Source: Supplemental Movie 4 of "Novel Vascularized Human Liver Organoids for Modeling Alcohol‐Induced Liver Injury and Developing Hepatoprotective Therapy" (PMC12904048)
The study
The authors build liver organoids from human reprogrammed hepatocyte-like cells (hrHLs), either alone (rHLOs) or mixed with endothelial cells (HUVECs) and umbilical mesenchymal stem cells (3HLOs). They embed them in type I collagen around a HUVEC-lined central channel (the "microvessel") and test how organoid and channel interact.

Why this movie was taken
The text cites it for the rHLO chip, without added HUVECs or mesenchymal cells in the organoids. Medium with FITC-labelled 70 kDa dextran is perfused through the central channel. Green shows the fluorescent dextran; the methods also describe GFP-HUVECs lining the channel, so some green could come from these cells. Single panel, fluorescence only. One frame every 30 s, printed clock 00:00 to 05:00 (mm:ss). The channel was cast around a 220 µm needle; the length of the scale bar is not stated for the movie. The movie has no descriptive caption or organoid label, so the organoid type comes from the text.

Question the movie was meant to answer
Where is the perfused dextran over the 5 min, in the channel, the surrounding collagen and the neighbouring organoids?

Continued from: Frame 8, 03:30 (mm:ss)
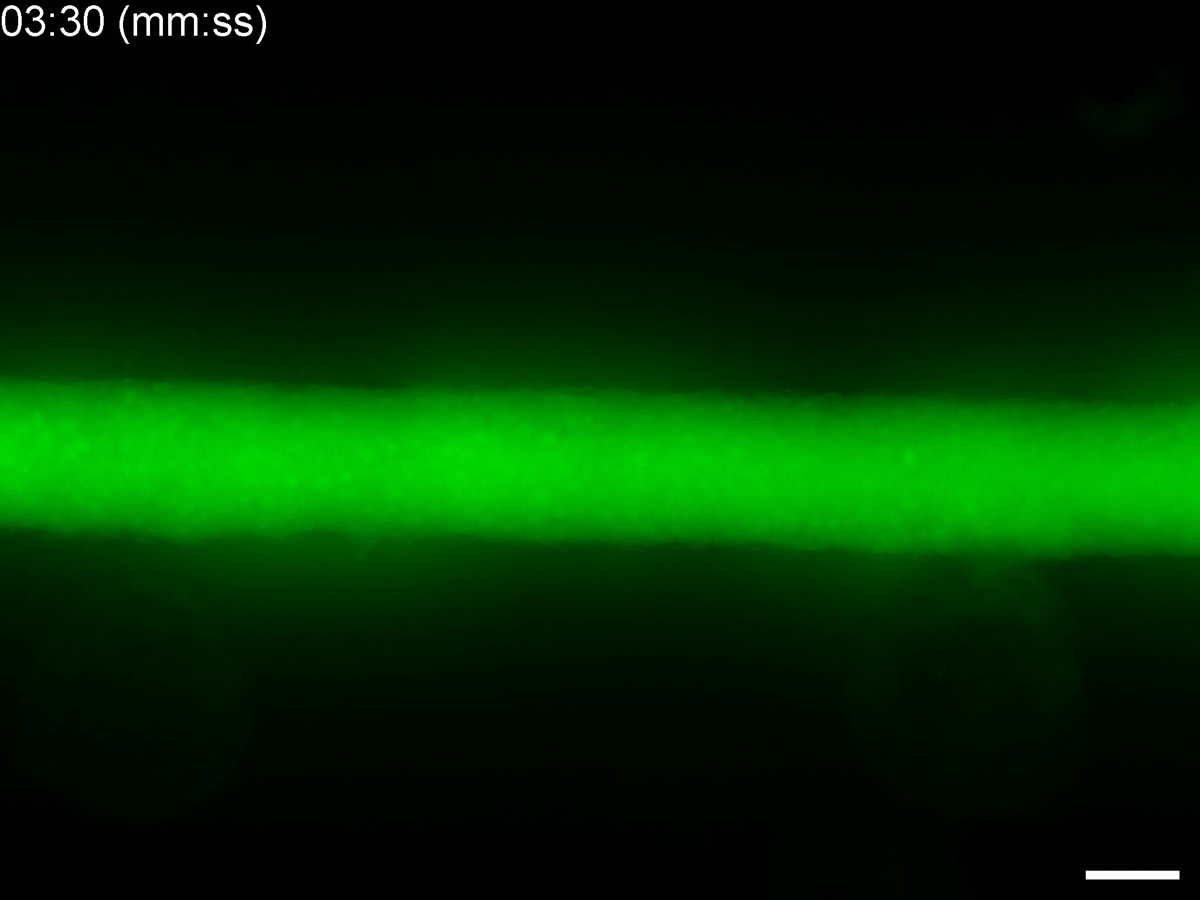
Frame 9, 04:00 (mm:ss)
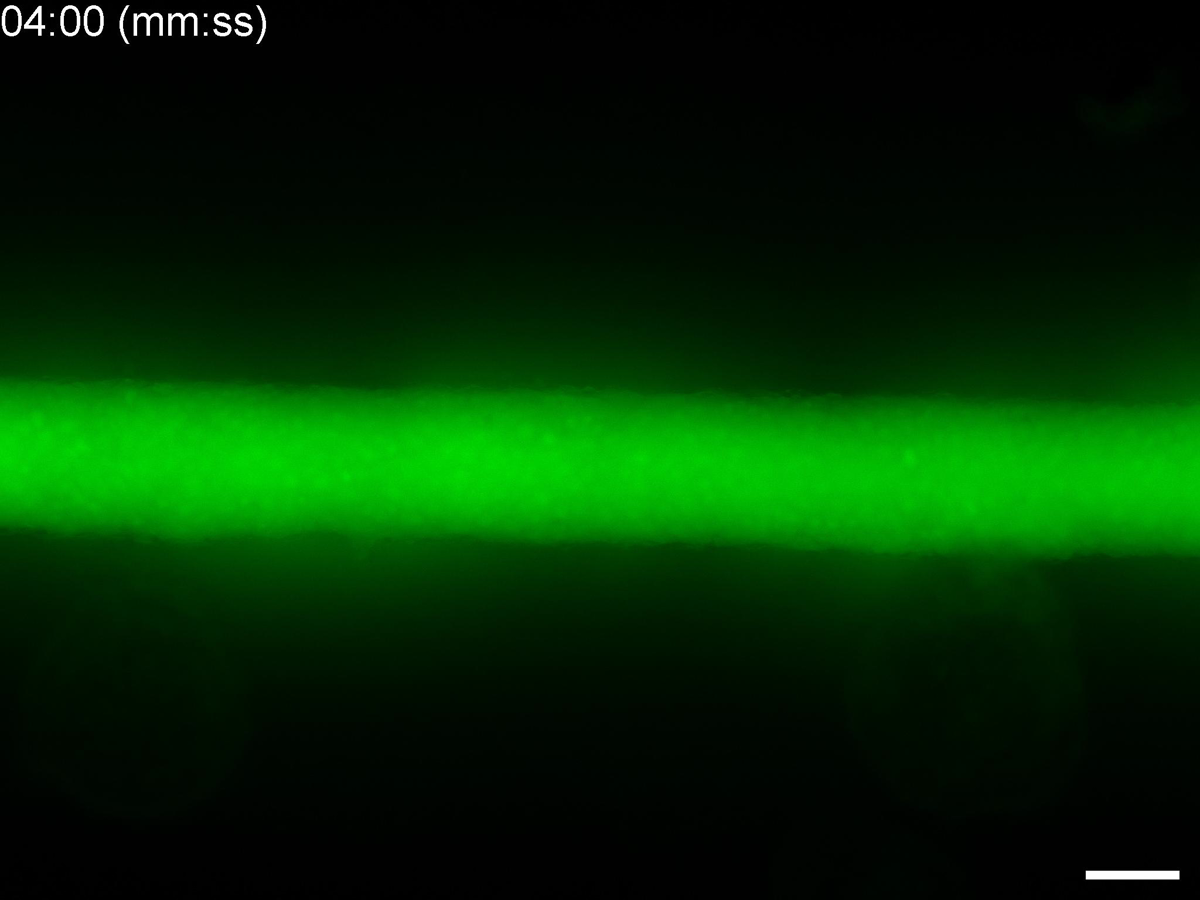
The lining still leaks dextran slowly, and the collagen gains about as small a step beside both walls as in the last intervals. The lumen is level or very slightly dimmer, so light scattered from a brighter channel cannot explain the gain, and the slow build-up still points to escaped dextran. The uneven pattern persists, with the haze strongest around the unmoving spur and along the same stretches of the opposite wall. The weak points in the HUVEC layer therefore seem stable over minutes.

The nearer organoid's faint rim exceeds the gel beside it by no more than at the first time point, and on the flank toward the other organoid by less, because the gel there has filled while the organoid changed little. A compact organoid that takes up little dextran would look this way, because it displaces dextran-filled gel, and its own outline would come mostly from autofluorescence or scattered light. The farther organoid behaves alike. Both interiors rise only by a trace that dextran above or below could supply, so the movie still shows dextran reaching the matrix around the organoids without demonstrable entry.

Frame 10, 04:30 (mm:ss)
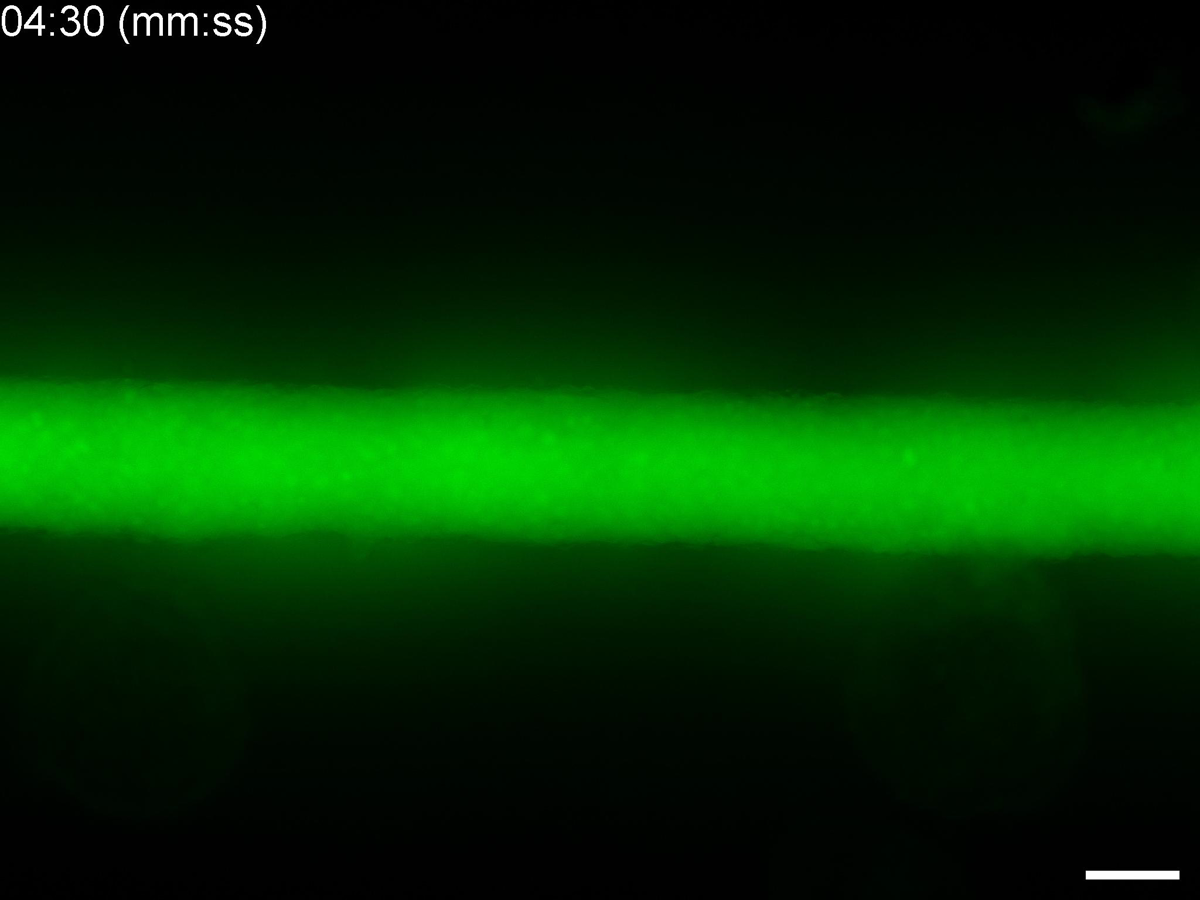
Dextran keeps seeping through the HUVEC lining and spreading outward through the collagen, while the lumen stays level. The haze gains slightly and by nearly the same amount close to the wall as well out in the gel, so its dim outer part grows most in proportion. Diffusion predicts this once the collagen beside the wall has partly filled: dextran arriving there is passed outward and the profile flattens.

The less leaky stretches of lining still lag, and the spur and the ragged fringe of the wall have not moved, so the barrier itself shows no sign of opening or resealing.

The nearer organoid keeps its faint rim, and the farther one remains a faint outline. Their interiors gain only a trace, no more than the gel at the same distance from the channel. The rHLOs therefore still look like compact bodies bordered by dextran-bearing matrix, with no visible vascular route carrying dextran into them, although slow uptake below detection cannot be excluded.

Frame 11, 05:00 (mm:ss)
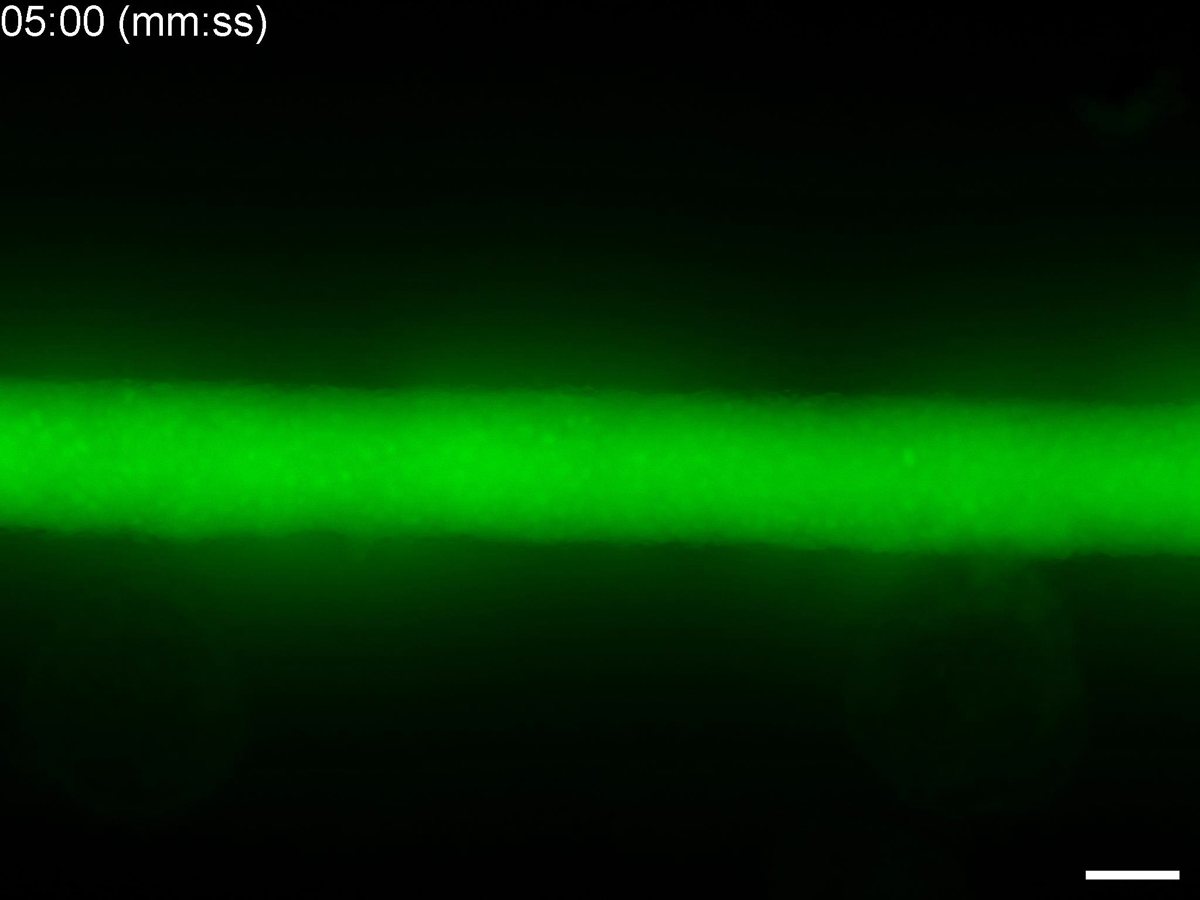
The lining is still leaking dextran at the end of the movie. The haze in the collagen gains only a trace of signal and breadth over this interval, about half the step of the first minute, while the lumen stays nearly level and sharply bounded. The slowing need not mean a tighter barrier, because the gel beside the wall has partly filled. If the channel kept its cast width, the haze now falls to a tenth of the lumen's brightness roughly 185 to 210 µm from the wall in the leakier stretches, with a fainter tail beyond. Diffusion over 5 min could account for that, though seepage and out-of-focus light may contribute. The spur has almost merged into its filled surroundings, and the less leaky stretches still lag, so the HUVEC layer probably kept the same weak points throughout.

Both organoids remain faint outlines. Since 00:00 their channel-facing sides have gained about half as much as the gel between them, and their interiors no more than the gel at the same distance, so dextran above or below is enough to explain it. Over 5 min, dextran therefore stays mostly in the channel, with a growing fraction in the collagen that reaches the organoids' vessel-facing sides. The movie shows no perfused connection into them, as expected for rHLOs without added endothelial cells, but it cannot exclude slow or weak uptake.

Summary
A HUVEC-lined channel in collagen holds medium containing 70 kDa dextran. The lining keeps most of the dextran inside but leaks some into the gel. At 00:00 dextran already fills the lumen, and an uneven haze just outside the wall suggests that some had leaked before the clock started. By 01:30 the haze has clearly grown on both sides while the lumen's brightness holds, which points to escaped dextran more than scattered light. From 02:30 to 05:00 the haze keeps strengthening and broadening in steps about half the size of the first ones, as expected while the gel beside the wall fills, though seepage could contribute. By 05:00 it falls to a tenth of the lumen's brightness roughly 185 to 210 µm from the wall, assuming the cast channel width; if the unlabelled scale bar is 100 µm, distances are about a quarter shorter. The same stretches leak most throughout, so weak points in the lining probably persist without opening or resealing. The nearly steady lumen (about 2% dimmer by the end) fits continued perfusion but does not prove it, because so small a loss might not dim a full channel. The two main organoids stay dim; their interiors gain a little, but no more than the gel at the same distance.

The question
The movie answers this partly. Dextran is mostly in the channel in every frame, and a growing minority appears in the surrounding collagen: between the organoids, the share of displayed signal lying outside the lumen rises from about 17% to 35%, part of it out-of-focus light. The comparison of 00:00, 01:30 and 05:00 shows this best. The haze reaches the vessel-facing sides of both organoids, which gain about half as much signal as the gel between them, but no perfused branch enters either. This fits rHLOs without added endothelial cells. Slow or weak uptake cannot be excluded: the organoids already glow at 00:00, there is no pre-perfusion frame, and out-of-focus light overlaps them. Part of the signal along the channel may be GFP-HUVECs. No acellular channel is shown, so the movie cannot show how well the lining works; in another chip, HUVEC-type vessels against collagen kept out 150 kDa dextran but let 20 kDa through [PMC5741747]. The paper's similar Supplemental Movie 5, probably the 3HLO chip, shows a bulging channel with dextran-filled pockets already at 00:00 and also a growing haze, but one unlabelled example cannot establish what added endothelial cells change.

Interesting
1. The haze grows unevenly along the wall, strongest around the fixed spur and parts of the opposite wall. HUVEC junctions may be loose or cells missing there. I am fairly sure of the pattern, which is already present at 00:00, less of the cause. VE-cadherin and nuclear staining of the same channel, with local permeability measurements, would test it.

2. Both organoids brighten about half as much on their channel-facing sides as the gel beside them. Tight hepatocyte packing may exclude dextran. The nearer one's faint rim is there from 00:00 and does not gain on the gel, so it is more likely autofluorescence or scattered light than collected dextran. My confidence is moderate for the difference and low to moderate for the cause. Confocal sections, a pre-perfusion image and a smaller dextran over hours would help.

3. One fixed bright spot within the channel's outline, beside the nearer organoid, stands out somewhat more at 04:00 and 05:00 than at 00:00, while other fixed spots hardly change. An endothelial cell may be taking up dextran, or a dying cell filling with it. My confidence is low, because the gain is close to frame-to-frame flicker and focus or GFP could explain it. Red dextran, washout and a viability dye would separate these.

